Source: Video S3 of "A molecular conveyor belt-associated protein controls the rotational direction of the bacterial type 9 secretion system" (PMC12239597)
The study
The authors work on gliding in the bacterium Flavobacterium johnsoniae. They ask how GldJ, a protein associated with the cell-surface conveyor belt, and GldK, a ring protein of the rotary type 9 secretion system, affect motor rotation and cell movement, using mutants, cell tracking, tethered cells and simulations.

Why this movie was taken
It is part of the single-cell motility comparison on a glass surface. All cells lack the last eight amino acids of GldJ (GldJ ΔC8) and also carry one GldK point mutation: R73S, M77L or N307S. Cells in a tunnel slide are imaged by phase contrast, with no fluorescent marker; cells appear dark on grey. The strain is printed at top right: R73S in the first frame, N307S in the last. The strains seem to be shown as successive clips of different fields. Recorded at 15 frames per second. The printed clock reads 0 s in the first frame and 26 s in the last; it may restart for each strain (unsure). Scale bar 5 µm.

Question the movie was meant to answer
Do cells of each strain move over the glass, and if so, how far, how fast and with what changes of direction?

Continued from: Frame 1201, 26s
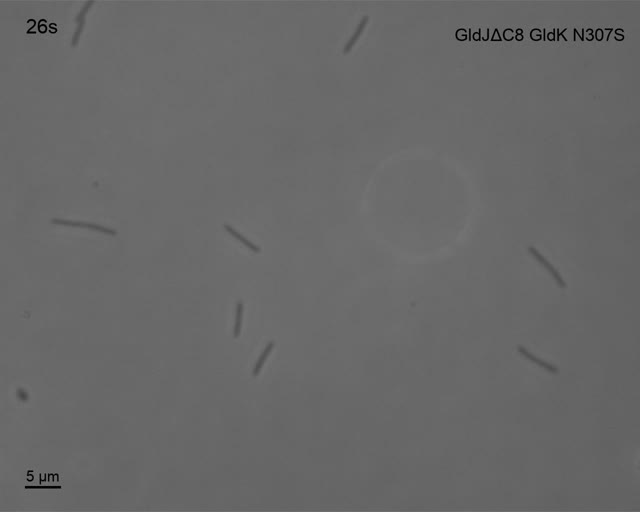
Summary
*F. johnsoniae* glides when the type 9 secretion motor, powered by proton flow, drives a belt thought to carry the adhesin SprB along a looping track; where SprB grips glass, the body moves the opposite way. GldJ is associated with the belt, and GldK belongs to the ring around the motor. Known work says trimming GldJ can stop gliding.

Each GldK variant with trimmed GldJ showed probable driven movement. In R73S (0–25 s), the cell near the scale bar ran about 5.5 µm in reverse at 2–5 s and spun well over 200° about one pole at 19 s, while the middle rod moved nearly 6 µm in steps by 10 s, then jumped back about 3 µm at 17–18 s. In M77L (clock restarted, to 25 s), most cells rocked or rolled in place, with short runs near 1.4 µm/s by 3 s and at 14–17 s. In N307S (clock restarted, to 26 s), one rod travelled nearly 9 µm between 4 and 14 s and then left, while others swung and reversed. Probably the drive works but grip keeps shifting.

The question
The movie answers this partly. Some cells of each strain move over the glass at about 1–2 µm/s in bursts; wild type averages 1.7 µm/s on glass (PMC8986121). R73S and N307S cells travel several micrometres, up to about 9 µm, whereas M77L runs reach only 3–4 µm and gain little ground. Reversals, pivots and stalls are common in all three. The best evidence is R73S at 2–5 s and 17–25 s, M77L at 0–3 s and 14–21 s, and N307S at 4–14 s and 24–26 s. Differing headings and stationary neighbours argue against flow.

With one small field per strain and no clip of trimmed GldJ alone or wild type, the movie cannot rank the strains or show that the mutations restore gliding. The study's other videos help. Most trimmed-GldJ cells that carry only ACP or LuxR changes shift lengthwise by about 0.1 µm or less in a typical second, and a labelled SprB spot barely moves on a trimmed-GldJ cell but travels about 10 µm in some 20 s once N307S is added. N307S therefore probably gets the belt moving again.

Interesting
1. An R73S cell turned counterclockwise about a nearly fixed pole at 19 s, at nearly one turn per second. That is too fast for diffusion and close to the rate of a tethered trimmed-GldJ cell in another video of the study, which turns clockwise. It may be a brief natural tether that exposes motor rotation. Confidence in the sense of rotation is low, since N307S cells swung both ways. Tethering R73S cells by anti-SprB and scoring direction would test it.

2. Two bent M77L cells kept mirroring their curvature without leaving, the central one four times (about 2, 8–9, 13–14 and 23–24 s) and the far-left one three times (about 3, 8 and 16 s). They probably rolled about their long axes; whether the belt drove this is uncertain, since Brownian rotation could too. Following an off-axis surface mark, with and without the proton uncoupler CCCP, would test it.

3. Several cells stalled, then slid or reversed abruptly while keeping much the same heading, such as R73S at 17–18 and 22–25 s. Adhesins on oppositely moving parts of the track may pull against each other until one lets go. I am moderately confident. Labelled SprB imaged by TIRF alongside cell tracking would test it.

